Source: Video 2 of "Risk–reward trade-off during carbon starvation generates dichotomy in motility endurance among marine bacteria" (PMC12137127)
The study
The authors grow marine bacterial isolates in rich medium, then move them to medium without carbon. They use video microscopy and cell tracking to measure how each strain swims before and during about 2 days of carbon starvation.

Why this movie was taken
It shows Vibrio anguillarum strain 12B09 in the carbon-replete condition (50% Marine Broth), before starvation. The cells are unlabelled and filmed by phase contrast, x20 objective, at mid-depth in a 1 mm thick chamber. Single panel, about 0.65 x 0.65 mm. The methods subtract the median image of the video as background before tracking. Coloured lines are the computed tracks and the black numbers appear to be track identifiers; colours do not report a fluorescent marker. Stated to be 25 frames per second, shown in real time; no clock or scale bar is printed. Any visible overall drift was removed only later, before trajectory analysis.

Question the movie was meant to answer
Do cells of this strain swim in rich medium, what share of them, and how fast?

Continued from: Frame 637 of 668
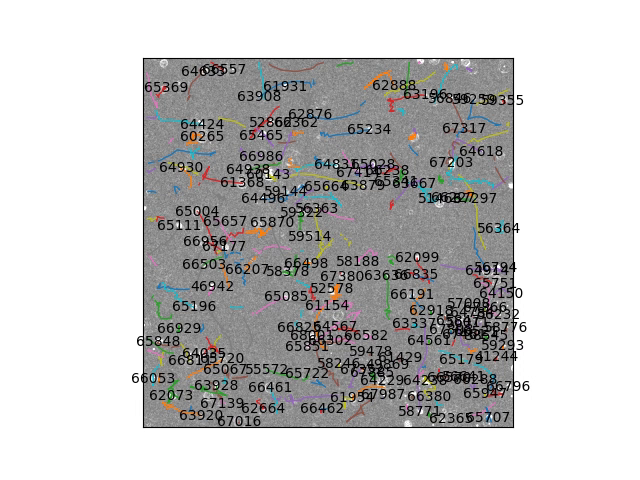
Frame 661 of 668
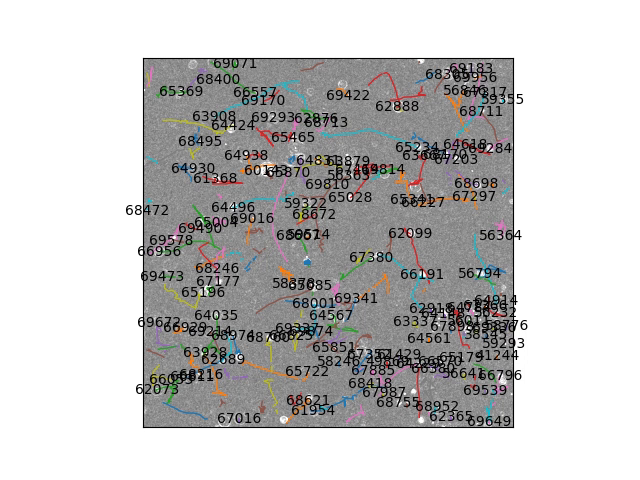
The fed population keeps swimming at an undiminished level over this 1.0 s. Cells 65870, 65234, 63908 and 64035 progress steadily by roughly 90, 90, 85 and 70 µm, or about 75 to 95 µm/s, as expected if their flagellar motors stay well powered. Cell 56363 extends the run it began last time by about 80 µm while 65028 swims about 70 µm nearly opposite, so flow is not carrying them.

Cell 62888 moves about 30 µm in the first 0.3 s beside a sharply V-shaped path, then gains almost nothing. The V fits a reversal plus flick; the stall could be another turn, a motor pause or a tilt in depth.

Cells 41244, 58776, 58246 and 49869 shift at most about 4 µm, again fitting drifting non-swimmers; track 59478 has ended. Nearly 27 s of filming thus show sustained, fast swimming alongside a non-swimming minority, although identifiers alone cannot give its exact share.

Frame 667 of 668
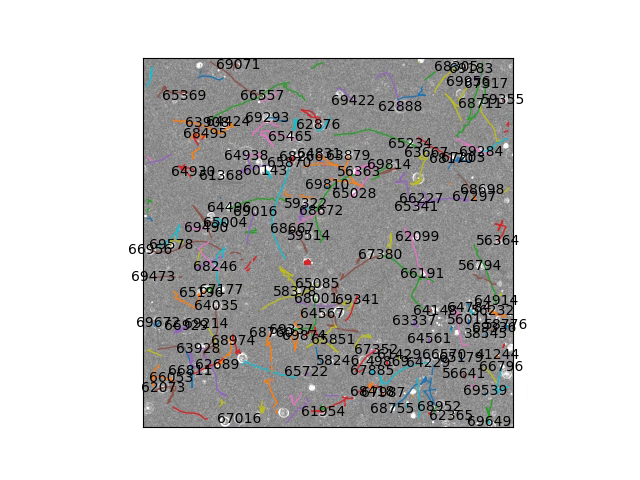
The fed cells swim on at an undiminished level through this last 0.24 s, too short for the population to change. Cells 65870, 63908 and 64035, already running steadily last time, and 56363 each add about 16 to 19 µm, or roughly 65 to 80 µm/s. Neighbours 64035 and 67177 move in nearly opposite directions, so flow is not carrying them. Cell 62888 creeps only about 5 µm, but not along the drift direction, so it may be swimming slowly again after its turn. Cells 41244, 58776 and 58246 shift about 1 to 3 µm, as non-swimmers would.

The fed baseline is therefore a majority of tracked cells swimming: at any moment about 70% of the readable labels move more than 8 µm in half a second, and about a fifth do little more than drift. The movers typically make about 50 µm/s, the middle half 33 to 67 µm/s and the fastest about 95 µm/s, with turns that fit motor reversals and flicks. This probably reflects well-energised polar motors. The exact motile share needs the full track analysis, and this movie says nothing about how long motility lasts without carbon.

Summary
Fed *Vibrio anguillarum* cells swim through open medium, in this species pushed by a polar flagellum whose motor, in marine vibrios, is typically driven by sodium ions. Respiration of organic carbon would maintain that ion gradient; neither gradient nor flagellum is visible here. At the start, tracks are too short to show motility. By 3.4 s, many cells have traced smooth paths in all directions, up to more than 100 µm long. The moving share and the speed then stay level through 26.6 s, as expected if fuel is not limiting.

Individual cells alternate runs and turns. Cell 24117 doubles back along its path at about 10.2 s and again at 11.4 s. Cell 44144 turns round near 21 s, runs nearly 200 µm in about 2.5 s, then apparently reverses again. Sharp V-shaped paths fit reversals with flicks. Swimmers keep entering and leaving the focal depth, so the tracked set changes while the population's behaviour does not. About a fifth of the labelled objects, such as 10802, do little more than drift slowly together, at about 2 µm/s.

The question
The movie answers the question largely. It clearly shows that this strain swims in rich medium: long paths on opposing headings (frames 85–667) exclude Brownian motion and shared flow. At any moment about 70% of readable labels move more than 8 µm in half a second, and this share stays at 68–74% throughout. In a non-motile starved strain from the same study, under 1% do so by the same measure. Among movers the typical speed is about 50 µm/s, the middle half 33–67 µm/s, and the fastest about 95 µm/s.

These are projected speeds over half a second, so depth motion and reversals lower them, and the share counts labels rather than cells. Swimmers are renumbered repeatedly and overlapping labels are missed. Non-swimmers drift by more than their own length each second, so median subtraction should not erase them. The movie contains no starved cells; in the companion movie of this strain after 24 h without carbon, only about 15% of labels move as far.

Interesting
1. Cells turn in at least two ways. Of about 670 turns sharper than 50°, 58% nearly retrace the path (over 150°) and the rest spread over smaller angles. A sharp turn is followed by a near-reversal more often (76%) than a near-reversal is (55%). This leans toward run-reverse-flick swimming, in which reversals and flicks alternate in *V. alginolyticus* [PMC4659942], but not strictly: 24117 retraces twice in a row (frames 257 and 285). Projection and track swaps blur this, so confidence is moderate. High-speed 3D tracking with a labelled flagellum would test whether the two turns alternate.

2. Some apparent cells do not swim despite ample carbon; 10802 only drifts for about 16 s (frames 205–601). They could be unflagellated, paused, dead or, in the crowded region, debris. Small net displacement alone is not proof: 39041 looks slow by its end points but runs out and back (frames 459–487). Confidence is moderate for non-swimming, low for cause. Flagellar and viability staining, then following single cells into starvation, could separate these.

3. Swimmers differ in speed and path smoothness; 136 crawls steadily at about 20 µm/s (frames 115–239), while neighbours exceed 75 µm/s, and 26669 follows a jagged path yet makes 45–60 µm/s out and back (frames 279–333). Motor drive, cell length or flagellar state may vary, but depth tilt and localization error also contribute. Confidence is low. 3D tracking combined with single-cell size and ion-motive-force measurements would test this.

